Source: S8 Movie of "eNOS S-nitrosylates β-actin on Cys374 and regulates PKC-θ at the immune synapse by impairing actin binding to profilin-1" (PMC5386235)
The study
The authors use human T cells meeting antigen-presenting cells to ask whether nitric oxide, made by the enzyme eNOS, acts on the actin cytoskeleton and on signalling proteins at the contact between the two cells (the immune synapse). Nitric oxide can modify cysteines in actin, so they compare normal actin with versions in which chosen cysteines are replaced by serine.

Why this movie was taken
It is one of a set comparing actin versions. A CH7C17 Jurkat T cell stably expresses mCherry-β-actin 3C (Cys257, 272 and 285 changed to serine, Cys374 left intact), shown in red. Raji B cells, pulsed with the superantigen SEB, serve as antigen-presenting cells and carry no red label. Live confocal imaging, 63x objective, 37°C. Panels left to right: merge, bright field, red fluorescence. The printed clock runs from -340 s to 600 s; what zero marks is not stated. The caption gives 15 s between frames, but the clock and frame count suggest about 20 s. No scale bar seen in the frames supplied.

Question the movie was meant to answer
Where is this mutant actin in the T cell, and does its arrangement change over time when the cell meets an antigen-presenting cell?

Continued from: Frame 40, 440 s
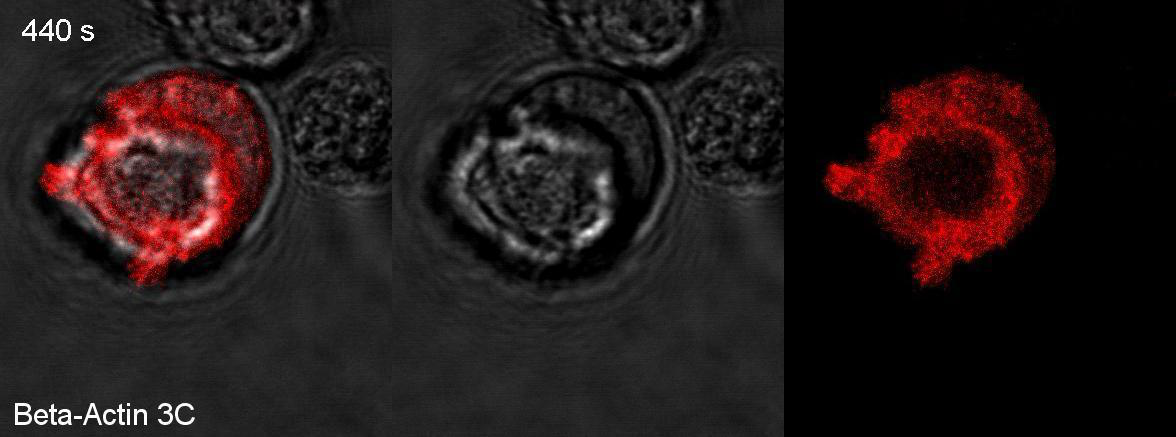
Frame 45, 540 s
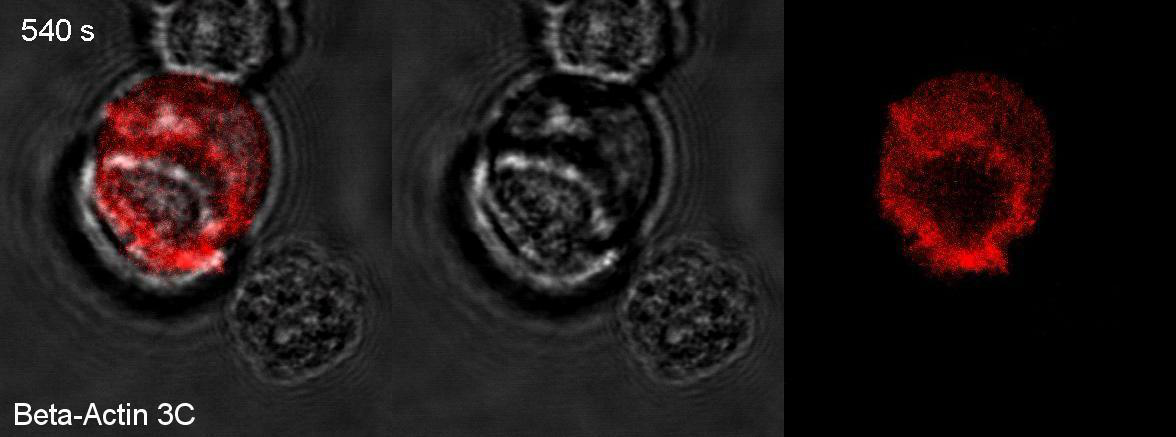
The T cell withdraws its outlying protrusions and gathers actin into one thick patch on the far side of the Raji cell. The knob on one flank shortens to a point by 460 s and is absorbed by 480 s, when actin 3C looks diffuse and the actin-poor hole blurs. Filament disassembly with myosin II contraction could do this, though tilting may contribute. The collar then sharpens: a focus left at the base of the other knob spreads along the far rim at 500 s, becomes a pointed tip at 520 s and a broad, dense patch by 540 s. Because it changes shape in every frame, it is better read as repeated local assembly than as one stable structure. A small protrusion also rises from the T cell's rear flank at 520 s and is mostly withdrawn by 540 s, so the edge still probes.

One neighbouring cell brushes the T cell's flank at 500 s, then slides round toward the far patch. The focus existed before that, so the neighbour probably did not induce it. The other neighbour presses against the T cell's rear without drawing obvious actin there.

More T cell body lies beside the Raji cell again, as the pair tilts back, and it dims relative to the patch. The conjugate therefore holds, but its actin remains an uneven, remodelling collar rather than a stable ring.

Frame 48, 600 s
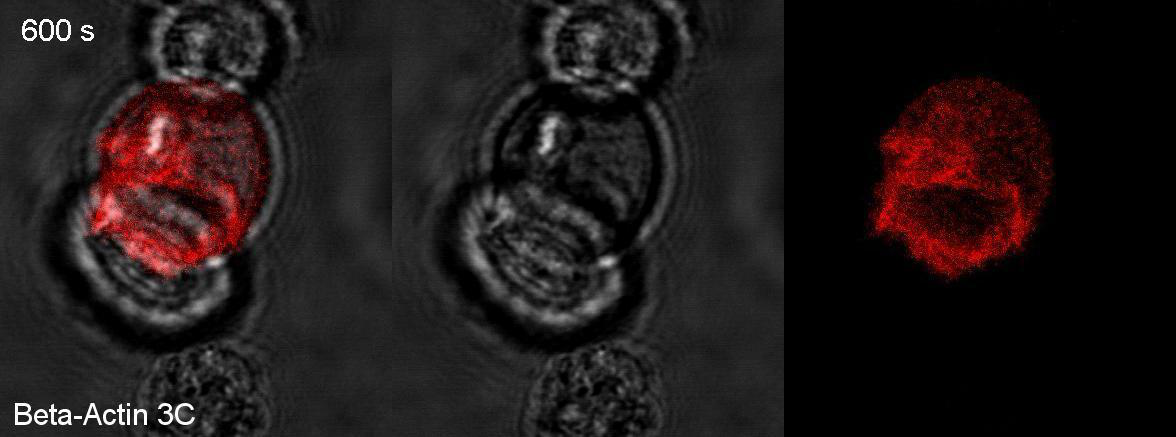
The T cell keeps its synapse but loosens its enclosure of the Raji cell, which emerges from the collar by 600 s. The far actin rim barely moves while the Raji outline shifts outward past it, so the pair is probably rolling back to a side view or the partner is slipping out, rather than the T cell withdrawing its edge. This strengthens rolling as part of the earlier apparent engulfment.

The ring meanwhile flattens into a narrow oval: the actin band along the T cell's base sharpens and moves toward the partner. Tilting could cause this, with local assembly contributing. As the T cell's rear comes back into view it dims, so actin 3C is again about twice as bright at the contact as behind it; overall signal has also declined steadily through the recording, probably by bleaching, so this contrast says more than brightness does.

The far patch disperses by 560 s, leaving a spike that points toward the departing neighbour and then shortens, while another point grows on the opposite flank by 580 s. The patch was therefore transient.

Actin 3C thus still forms a dynamic synaptic ring about ten minutes after onset, without needing the three cysteines, although endogenous actin may help.

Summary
A T cell meeting an antigen-bearing partner typically moves its actin from exploratory protrusions to the contact, spreads, and clears actin from the centre into a ring. Here the T cell first probed with short-lived, actin 3C-bearing spikes and surface ruffles (-340 to -60 s). A probable Raji cell touched it at about -220 s; brief actin foci appeared at the contact at -200 and -120 s, but lasting recruitment began only from -40 s. By 40 s a dense sheet spanned the contact. From -20 to 100 s the T cell's rear lost more than half its signal while the total in the plane ended almost unchanged, consistent with recruitment from a shared pool. An actin-poor centre opened, and a closed ring was in view by 100 s, partly because the contact probably tilted into the plane.

The ring then kept remodelling. One edge retracted by 220 s and was thickened, but hardly re-extended, by 260 s. From about 200 to 340 s the Raji cell's far edge moved toward the T cell by about half a T cell diameter, and this movement, probably rolling or inward pulling, explains most of the apparent enclosure at 340 s. Distribution became more diffuse, a sharper band returned by 440 s, and a ring still bordered the contact at 600 s. Arp2/3 assembly, disassembly and myosin II tension are plausible drivers, but none was measured.

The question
Actin 3C starts throughout the T cell body and in its protrusions (-340 s), then concentrates at the contact (-40 to 40 s) and forms a peripheral ring around an actin-poor centre (80 to 160 s). The bright actin outshines the T cell's rear about fivefold at 100 to 180 s, about 1.5-fold from 340 to 480 s, when the pair is probably rolled, and just over twofold at 600 s. Overall signal falls by 60% across the movie, largely progressively and probably by bleaching, so late faintness alone is not evidence of lost actin.

The movie answers location and change over time clearly. It answers true central clearing only partly, because Raji texture within the hole also fits a collar around a bulging partner, and early saturation and rolling limit comparison. In the companion wild-type recording, one cell forms an open ring by 90 to 120 s after contact and keeps it to 420 s, so the 3C ring forms on a similar schedule; the companion C374S cell shows weaker, patchy contact actin without a clear ring. Single cells, different views and probable endogenous actin cannot show whether the 3C mutation alters synapse behaviour or its response to nitric oxide.

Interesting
1. The T cell made only brief actin foci at the contact for about three minutes after touch, then switched within 40 s. This could reflect a signalling threshold or delayed encounter with SEB. The delay is clear; its cause is uncertain. Calcium imaging with actin, across SEB doses and without SEB, would test it.

2. The T cell lost a stretch of synapse edge between two persistent lobes (180 to 220 s), then thickened that edge where it lay (260 s) instead of spreading it again. Adhesive anchors under myosin tension could explain this. I am confident of the retraction and thickening, but not of the mechanism. LFA-1 and myosin imaging with acute myosin II inhibition would help.

3. The T cell appeared to enclose its partner, which later re-emerged. Between 300 and 340 s the actin edge drew back slightly while the Raji outline moved inward, so rolling or pulling of the partner explains this better than active wrapping; confidence in real wrapping is low. Fast volumetric imaging with both membranes labelled would separate these and show any membrane transfer.

